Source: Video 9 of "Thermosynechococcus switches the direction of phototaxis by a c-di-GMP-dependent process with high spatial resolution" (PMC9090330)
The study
The authors film the thermophilic cyanobacterium Thermosynechococcus vulcanus moving on glass at 45°C, light it from the side with coloured LEDs, and test which photoreceptor genes affect how it responds to light (phototaxis). Movement depends on type IV pili, thin filaments that extend and retract.

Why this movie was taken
It is one of a set in which wild type and photoreceptor mutants get the same light sequence. These cells lack sesC, the gene for a photoreceptor known from earlier work to make or degrade the signalling molecule c-di-GMP depending on light colour. No fluorescent marker: cells appear as dark rods in near-infrared transmitted light, and the side light is filtered out of the image. Side light comes from the right: green from 0 to 4 min, green plus blue from 4 to 8 min, green from 8 to 12 min. The printed clock (min:s) runs from -01:00 to 13:56; frames are about 4 s apart. Field 750 × 563 µm.

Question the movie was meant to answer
How do cells without SesC move and arrange themselves before, during and after each light phase?

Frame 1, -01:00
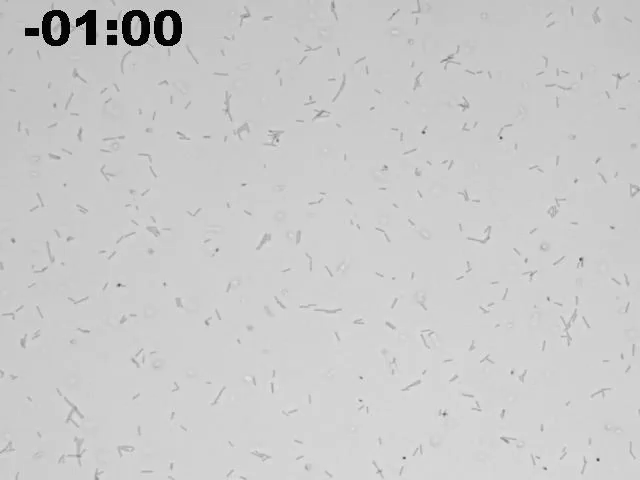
These rod-shaped cyanobacteria crawl on glass using type IV pili: thin filaments, invisible here, that extend, stick to the surface and retract, hauling the cell along. Known work places these pili at the cell poles, so direction depends on which pili are active and where. A cell sensing light direction can bias that activity and move toward or away from the source. Photoreceptors also report colour: SesC makes or degrades c-di-GMP depending on wavelength, and this messenger can change how pili drive movement. With sesC deleted, the experiment asks whether cells still find the light axis under green, and whether adding blue still changes their response.

One minute before side light, the population shows no common order. Rods, mostly around 10 µm long, lie scattered across the glass at many angles, with no obvious alignment or gathering toward the future light side. Most are single, while some touch at their ends or sides in small groups; longer, bent rows are probably cells still joined after division or meeting end to end. A few compact dark spots may be cells standing on one pole, though debris is possible. This is the unstimulated baseline; one frame cannot show whether the pili are already moving cells.

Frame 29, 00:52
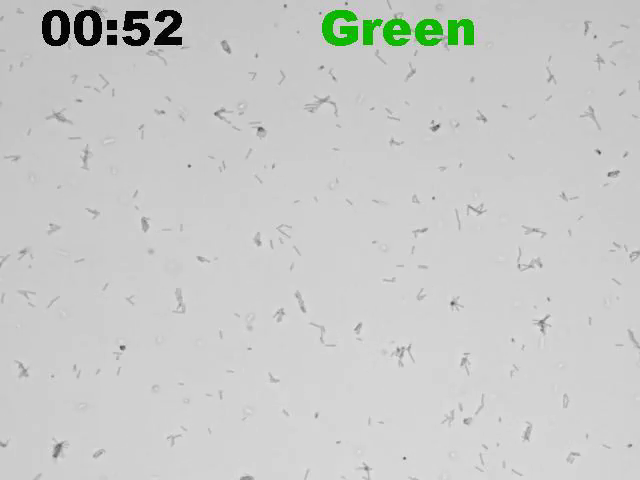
The ΔsesC cells gather into small groups and, within about half a minute of green, those groups begin to crawl away from the light. In the dark minute rods already moved at roughly 0.9 µm/s with no net direction, and neighbours changed angle independently, which points to pili pulling each cell rather than a shared flow. A few bundles were also forming by then.

For the first 20-25 s of green the groups still show no common heading, and the rods slow as more of them come to lie side by side in compact, darker bundles. From about 00:25 the bias away grows; by 00:40-00:52 about four groups in five move that way, averaging roughly 0.8 µm/s. Single rods follow more weakly. The delay suggests that light sensing takes tens of seconds to redirect the pili.

Several groups have opened by 00:52 into stars, with rods radiating from a dark core that is probably made of overlapping or upright cells. Crawling cells probably collide and stay attached, perhaps because pili grip neighbours as well as glass. Grouping was already rising in the dark, so green may have sped it up rather than started it; continued chance collisions are an alternative.

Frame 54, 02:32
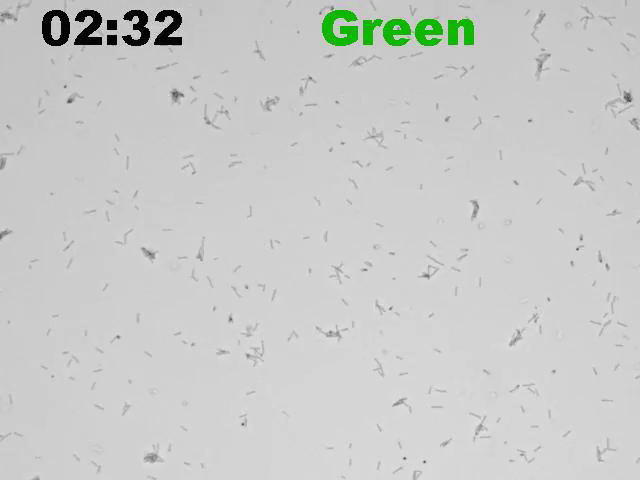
The ΔsesC groups keep crawling away from the light under green, but the bias weakens as the interval goes on. Until about 01:40 groups average roughly 0.7 µm/s away and more than four in five share that heading; faster ones, such as a star near the dark-side edge and a looser cluster near the field centre, reach about 1 µm/s. After 02:10 the average falls to about a third of that, and several groups stall or step back. Moving single rods share the bias early, then lose it. A few rods keep their place and angle throughout, so drift of the stage or medium cannot explain the travel.

The groups are also fluid. Bundles open into bent chains, stars and Y shapes within tens of seconds, and loose rods are again common late in the interval, so contacts are probably temporary pilus-mediated grips.

Cells therefore still sense light direction without SesC. Wild type filmed under the same sequence approaches the lamp under green and turns away about a minute after blue is added, so SesC probably helps set the sign of the response, perhaps by lowering c-di-GMP under green.

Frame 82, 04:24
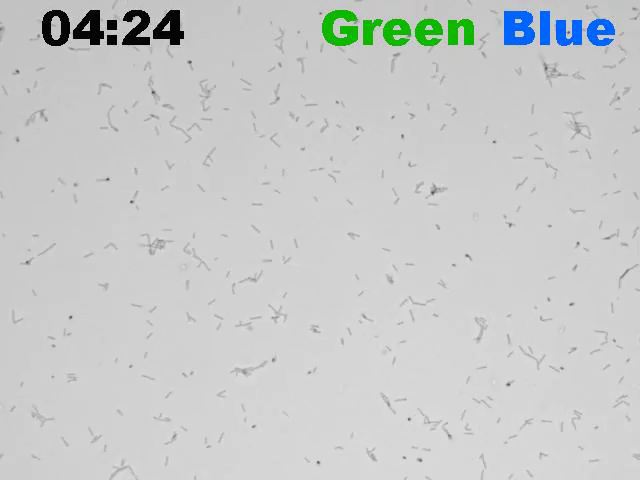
The ΔsesC groups come apart across the field during the second half of green, while those that remain still drift away from the light. Compact groups loosen into bent chains and single rods, so that by 04:00 loose rods are clearly more numerous and a smaller share of cells sits in groups. Remaining groups average only about 0.4 µm/s away and single rods show no net direction. A star nearest the lamp crawls away at about 0.8 µm/s until 03:28, then at roughly half that; a group just above it barely travels. Cells are probably releasing pilus grips on neighbours, perhaps as c-di-GMP falls under green. Compact dark dots, probably upright cells, also become more common, being scattered widely by 03:48.

Blue light disturbs the movement within seconds. From about 04:04 to 04:16 the groups lose their bias and on average hover or edge slightly toward the light; the lamp-side star stalls and the group above it shifts a little that way. By 04:16-04:24 single rods, which had no bias before, begin to move away. The timing points to a response to blue, though the lapse rests on few groups and a chance pause cannot be excluded.

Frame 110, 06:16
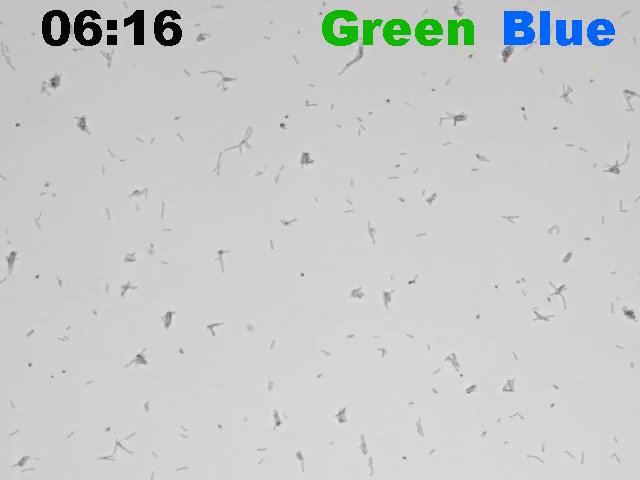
The ΔsesC cells now crawl away from the light clearly and persistently under green plus blue, and they gather as they go. The change is quick and shared: from about 04:20 groups average 0.7-1 µm/s away, about twice their late-green pace, and roughly nine in ten share the heading. Single rods, which had no net direction late in green, now also move away, though more slowly. A compact group near mid-field and the lamp-side star each travel about 140 µm in under two minutes, and the loose cluster on the dark side goes further and nears the field edge. One dark-side group pauses from 05:40 to 05:56 while its neighbour keeps going, which argues for pilus-driven crawling rather than drift.

The onset soon after blue, in groups and single rods alike, suggests that blue strengthens the movement away; similar group speeds early in green mean that blue is not required for it.

Trailing rods fold into dark clumps, and loose rods become sparser, probably because moving groups collect them, although some rods leave the field. Cells without SesC can therefore still respond to blue. Another blue-activated c-di-GMP-making enzyme, SesA (PMC5871770), might contribute, but this movie cannot test that.

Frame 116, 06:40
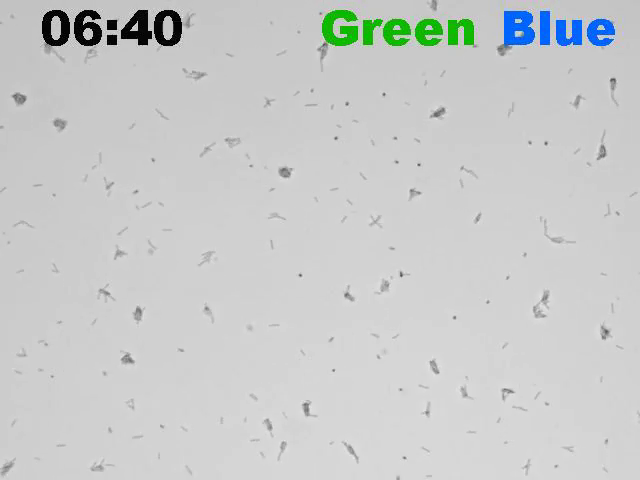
The ΔsesC groups keep crawling away from the light under green plus blue, at roughly 0.7-1.8 µm/s for the clearer movers. The compact mid-field group advances about 30 µm, and one dark-side clump over 40 µm, while a lamp-side triangular group hardly shifts and a few single rods stay fixed. The response therefore remains partial and shows no sign of reversing.

Cells also keep changing partners. Two dark-side groups with projecting rods draw into rounded clumps, while a branched chain near them breaks into smaller pieces. On the lamp side, two loose stars partly scatter and then rejoin as one group. Pili probably grip and release neighbours within seconds, so compaction and break-up run side by side.

Many loose rods turn with little obvious net travel. Some dark dots appear or vanish within seconds, supporting the idea that these are cells tipping onto one pole rather than debris.

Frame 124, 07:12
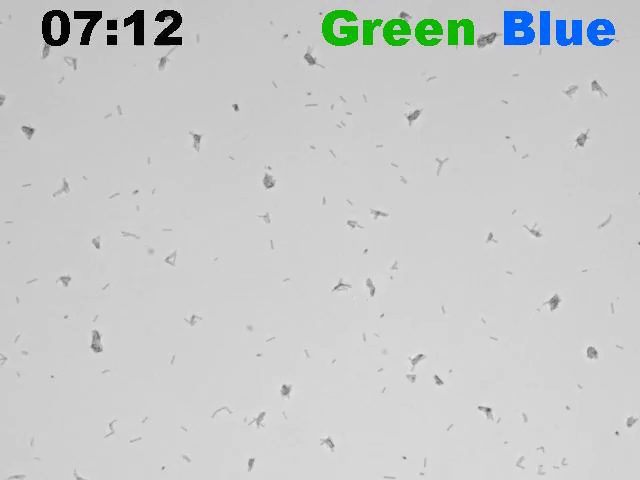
The ΔsesC groups continue to crawl away from the light under green plus blue, with no reversal more than three minutes after blue came on. The compact mid-field group manages only about 0.7 µm/s, while a dark-side clump covers nearly 40 µm and another reaches the field edge. The response stays uneven: one lamp-side group hovers, then steps about 15 µm toward the light between 07:00 and 07:08, while a few single rods keep their place and angle.

Groups also grow by merging. Two dark-side clumps draw together and fuse between 07:00 and 07:08. The lower one had barely advanced, yet the fused group then moves at over 2 µm/s, perhaps because more pili pull in the same direction; one example cannot establish this, and reshaping may add to the apparent speed. Nearby, a loose bundle opens into a hollow triangle of rods and still travels, so moving together does not require tight packing.

Several dark dots disappear, probably upright cells tipping down or joining groups.

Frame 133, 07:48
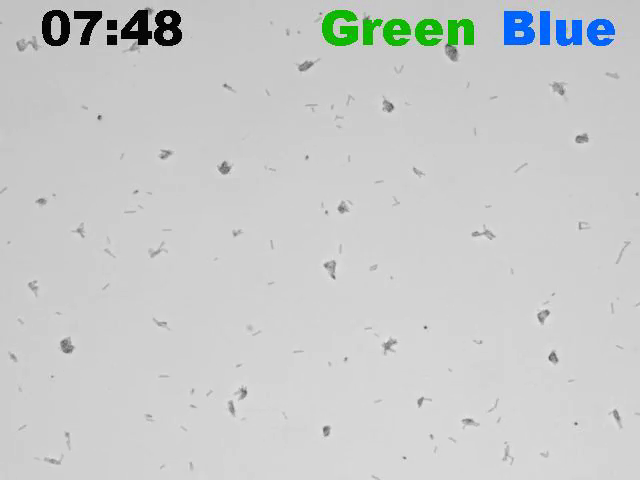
The ΔsesC groups keep crawling away from the light as the green-plus-blue phase nears its end, still without reversing. The compact mid-field group covers about 50 µm in 36 s (roughly 1.4 µm/s), and a lamp-side clump moves about 45 µm at a steady pace. Another lamp-side clump shifts slightly toward the light and returns, and a few single rods hold their place and angle, so the bias remains partial.

Unequal speeds help groups meet. A lamp-side star overtakes a nearly stationary smaller group ahead of it, and the two travel on as one branched cluster. Two mid-field groups also join. This favours collision followed by pilus-mediated adhesion, though attraction between cells is not excluded.

The fused dark-side clump rounds up but averages only about 1 µm/s, so its earlier burst above 2 µm/s did not last; this weakens the idea that fusion itself raises speed. The hollow triangle nearby opens into a crossed, branched chain, so pilus grips are still being released.

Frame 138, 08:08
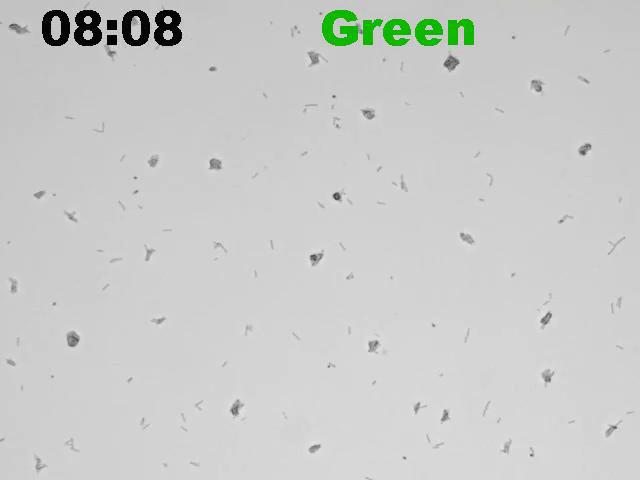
The ΔsesC groups keep their partial bias away from the light as blue goes off, between 07:56 and 08:00. Two lamp-side and upper mid-field clumps cover about 25 µm in 20 s, and several others make 15-20 µm, continuing after the switch. Eight seconds of green alone brings no shared reversal. Either c-di-GMP and pilus activity take longer to adjust, or losing blue matters little to these cells.

Not all groups follow. A rounded dark-side clump steps about 12 µm toward the light before blue ends, then nearly stops. A mid-field group also halts around 07:56 as it draws into a dark core with a few protruding rods; that stall precedes the switch, so blue removal did not cause it.

Adhesion goes on under both light conditions. Two neighbouring dark-side groups join by 07:56 and then barely advance, probably because their pili pull in competing directions. The branched lamp-side cluster tightens while still travelling, so compaction alone does not stop movement.

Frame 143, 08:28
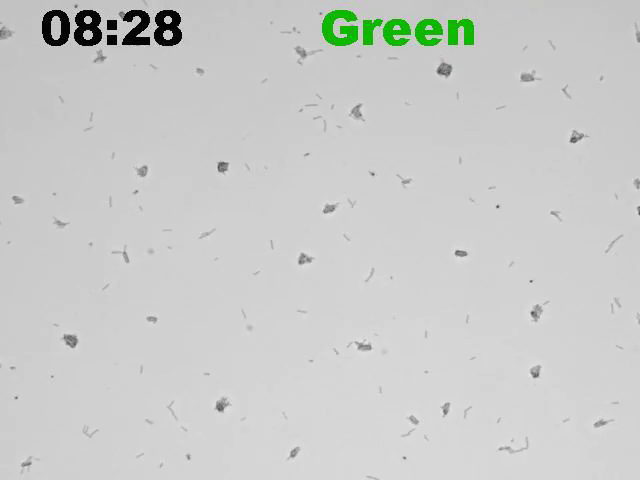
The ΔsesC groups still crawl away from the light under green alone, and the loss of blue has not yet changed their average pace. Clear movers cover mostly 10-15 µm in 20 s, with some at 24-29 µm; the mean, about 0.5 µm/s, matches that of the 20 s spanning the switch. Individual groups vary: some that were quick then are slow now, and several that had paused now advance. Two upper, lamp-side to mid-field clumps advance until about 08:16 and then stall, while others farther from the top keep going. One dark-side square clump creeps toward the light and then edges back. New clumps enter at the lamp-side edge, consistent with continued travel away from it. Such pauses look like turnover in pilus activity within each group rather than a shared response to losing blue.

The mid-field group that halted as a dark core flattens into a bundle by 08:12 and later shifts slightly away from the light, so that packing was reversible. Near the dark core's upper neighbour, a small cluster breaks into loose rods, and a lower lamp-side cluster unfolds into a curved chain, probably as pili release their grips.

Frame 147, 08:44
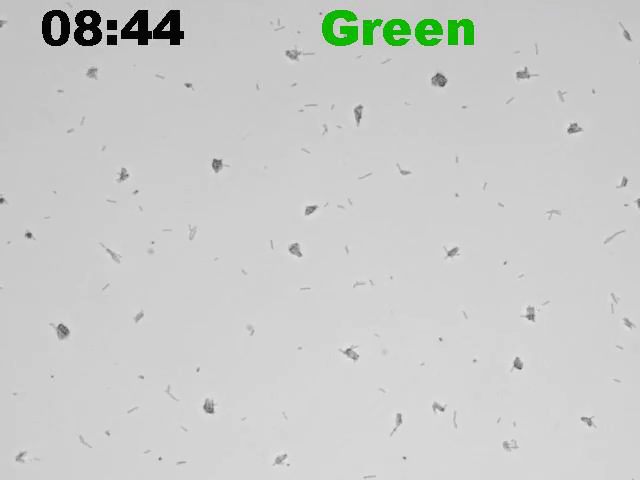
The ΔsesC groups keep crawling away from the light under green alone, on average slightly faster than just before: several cover 15-22 µm in 16 s (about 1-1.4 µm/s), and one dark-side cluster covers nearly 40 µm. Blue is therefore not needed to sustain their pace at this stage; spontaneous fluctuation in pilus activity fits the small ups and downs. The bias stays partial: an upper mid-field clump only elongates in place, another upper clump moves mostly sideways to the light axis, and a few single rods stay fixed.

Cells also rearrange while travelling. The fast cluster draws into a compact dark clump, a dark-side three-armed group realigns into one slender bundle, and a lamp-side chain folds into a loose clump with little travel. Changing pilus grips probably drive these changes, and shape does not obviously set speed.

One dark-side rod becomes a dot, lies down, then becomes a dot again at nearly the same place within 12 s. This is the clearest support yet that some dots are cells tipping onto a pole, probably pulled by polar pili.

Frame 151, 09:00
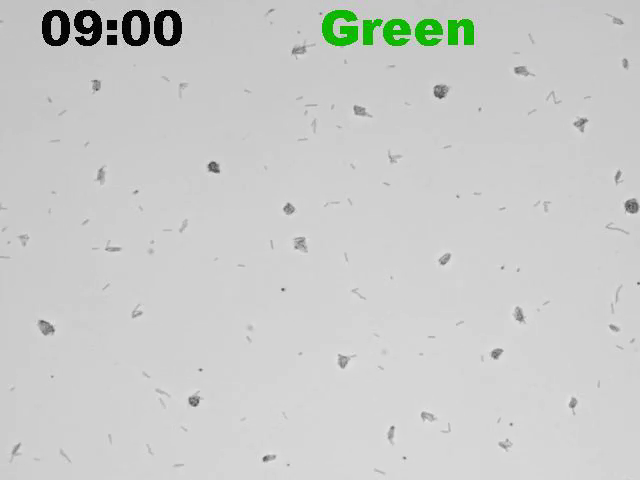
The ΔsesC groups keep their uneven movement away from the light one minute after blue went off. A mid-field clump and two others, one dark-side and one lamp-side, each make about 25 µm in 16 s (roughly 1.6 µm/s), and several more cover 12-20 µm. The big upper clump instead shifts mainly across the light axis, while two others, one near mid-field, edge 7-8 µm toward the lamp. Green alone therefore still produces no shared reversal.

Packing changes both ways. A lamp-side star pulls its projecting rods into a parallel bundle, then a smooth oval, while advancing only about 8 µm. Meanwhile a dark-side clump opens into a paler triangle, and a three-armed group sheds a rod. Pili probably grip and release neighbours here independently of net travel.

Two neighbouring lamp-side rods shrink to dots, then lie flat again, one at a new angle. Tipping onto a pole may thus let a cell reorient, though this looks undirected.

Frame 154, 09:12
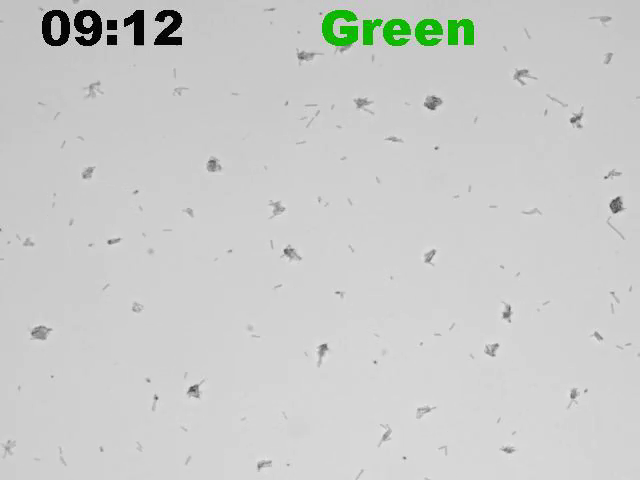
The ΔsesC groups keep their partial movement away from the light under green, while many loosen their grip on neighbouring cells. A triangular mid-field group covers about 27 µm in 12 s (roughly 2 µm/s) as it draws out into a dark head with trailing rods. The large lamp-side clump and several others make 14-19 µm. Two upper clumps hardly advance, a lower dark-side clump shifts about 12 µm across the light axis, and the big upper clump again drifts diagonally.

At least four compact groups open into stars or fans, some travelling and some not. This resembles the loosening late in the first green phase, so lower c-di-GMP under green might weaken adhesion. Random turnover of pilus grips remains possible, especially since one dark-side pair of crossed rods packs together.

On the lamp side, a rod joins a bent pair and the chain changes shape while moving on, showing that some bent rows form by contact. Nearby, two dots become rods and a rod becomes a dot, so tipping runs both ways.

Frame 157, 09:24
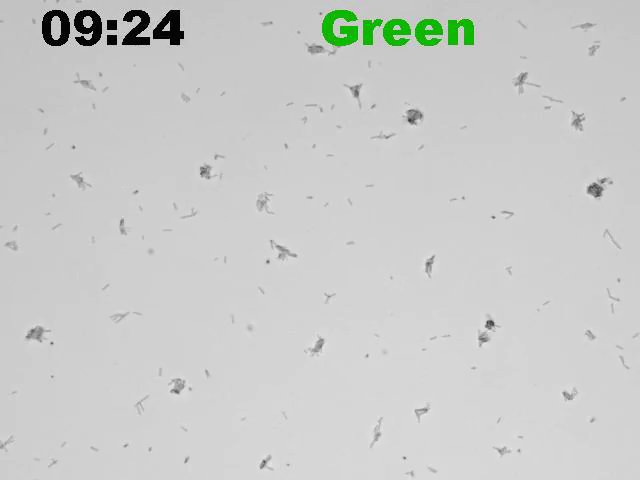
The ΔsesC groups keep their uneven bias away from the light under green. The big upper clump and the large lamp-side clump each gain over 20 µm along the light axis in 12 s, yet shift about 17 µm across it in opposite directions, almost all within the first 8 s. Uneven pilus pulling among the clumped cells fits this better than flow. A dark-side group near the lower edge covers about 20 µm, while two upper lamp-side groups hardly advance.

Loosening continues: a dark-side ring of cells opens into a fan, and a compact clump releases a short chain. But the upper of two lamp-side groups draws into a dark core as they converge and touch, and the large lamp-side clump reaches a small cluster beside it. This mixture favours turnover of pilus grips over a general, green-driven loss of adhesion.

Two single rods on the lamp side also meet, then separate within seconds, so contact does not always bind cells.

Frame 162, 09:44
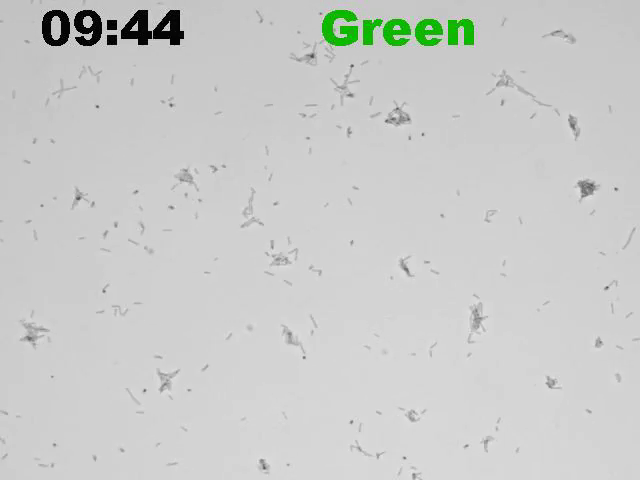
The ΔsesC groups now loosen across much of the field while their uneven movement away from the light continues under green. On the dark side, three clumps open into stars or fans, and an upper star breaks into separate rods. The big upper clump spreads into a gapped triangle yet still gains about 18 µm in 20 s. Loose rods are clearly more common, many beside the groups they probably left.

My earlier view that balanced grip turnover fits better than general loosening now looks too strong, because release outweighs packing here. Since this follows blue removal by about 100 s and resembles the first green phase, falling c-di-GMP might weaken adhesion, perhaps through SesB, which other work describes as a c-di-GMP-degrading photoreceptor. Slow group ageing remains possible.

Adhesion persists locally: the two converging lamp-side groups fuse by 09:32 and stretch out, gaining only about 10 µm, while an upper lamp-side star narrows into a bundle. A mid-field group sheds rods yet covers nearly 30 µm, so losing members does not stop travel.

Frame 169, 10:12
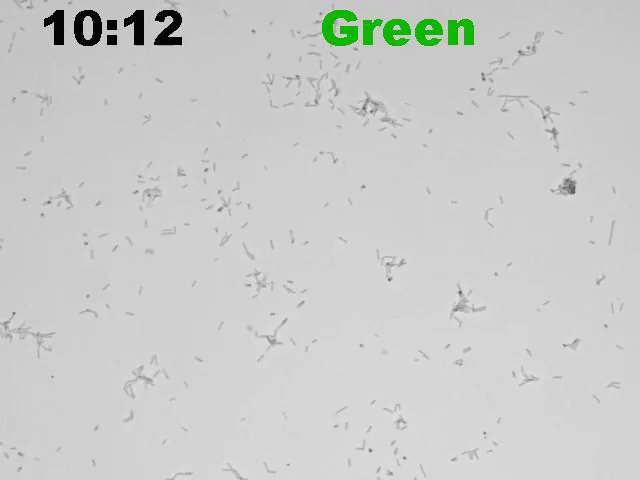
The ΔsesC groups are now breaking up across most of the field about two minutes after blue went off, which strengthens the case for a general loss of adhesion under green. Two neighbouring upper groups spread into a gapped ring by 10:04, then scatter as separate rods. Two dark-side groups also shed many rods from about 09:56, leaving halos of loose cells, and the star near the dark-side edge stretches into a branched chain. Pili are probably releasing neighbours while still pulling on glass; falling c-di-GMP is a plausible cause, but group ageing is not excluded.

Loosening does not abolish the bias away from the light. The big upper clump frays yet gains about 33 µm in 28 s (1.2 µm/s), while a densely packed lamp-side clump stays largely intact and gains roughly 22 µm. A small triangle of rods opens into a chain with almost no net travel.

Contacts still form: an upper lamp-side group stretches out and meets its neighbour's fraying tail, making one broken string. Adhesion is therefore weakened, not lost.

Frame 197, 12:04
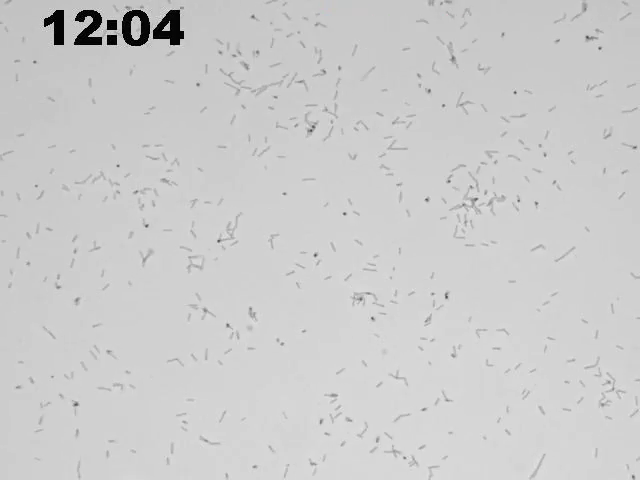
The ΔsesC cells now disperse almost completely under green: release from neighbours outpaces regrouping, and by 12:04 mostly separate rods cover the field. Breakdown is staggered. The upper clump opens into a ring by 10:32 and scatters by 10:48, the dark-side groups come apart by about 11:08, and the dense lamp-side clump holds until then before fraying into a loose patch. Perhaps more mutual contacts let larger clumps last longer.

The shrinking groups still travel away from the light. The dense clump and a mid-field group each cover about 110-115 µm in 112 s, near 1 µm/s. The freed rods are lively and share the bias: those that move average about 0.3-0.4 µm/s away. Weakened cell-cell adhesion has therefore stopped neither pili pulling on glass nor directional sensing by single cells. Dark dots become more than twice as numerous as at 10:12, roughly in step with the freed rods, probably because released cells often stand on one pole.

Dispersal across the field fits falling c-di-GMP without blue, perhaps through SesB, but slow ageing of groups remains possible. Green has just gone off, too recently to show any lasting effect of darkness.

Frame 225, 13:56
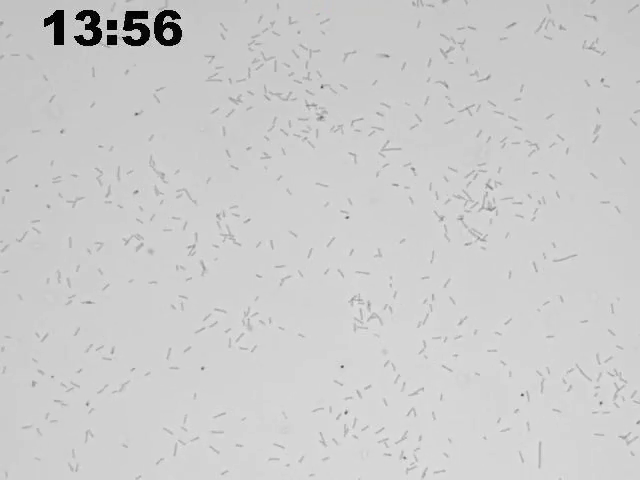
With the side light off, the ΔsesC cells almost stop within about 20-25 s, and when movement returns it has no direction. Single rods, which crawled at about 0.8 µm/s late in green, slow to below 0.2 µm/s by 12:24 and hold nearly still until about 13:00. They then speed up to roughly 0.3 µm/s, turning and changing neighbours with equal shares toward and away from the lamp. The dense lamp-side patch and the mid-field group shift no more than about 20 µm. Light therefore supplied both the heading and, at first, much of the drive; a drop in energy supply or in light signalling to the pilus motors would fit, and neither is measured here. The stop also argues against drift.

Upright cells lie down during the same stop: dark dots fall from about 30 to 5 between 12:04 and 12:24 while rods stay equally sharp, so focus is not the cause. A few return as movement resumes, which suggests that standing on a pole needs active pili.

Remaining contacts keep loosening. A square of rods opens into a ring, then comes apart by 13:56, while a neighbouring clump persists as a loose cluster. No compact groups re-form; c-di-GMP may remain low, or slow, scattered cells may simply meet too rarely.

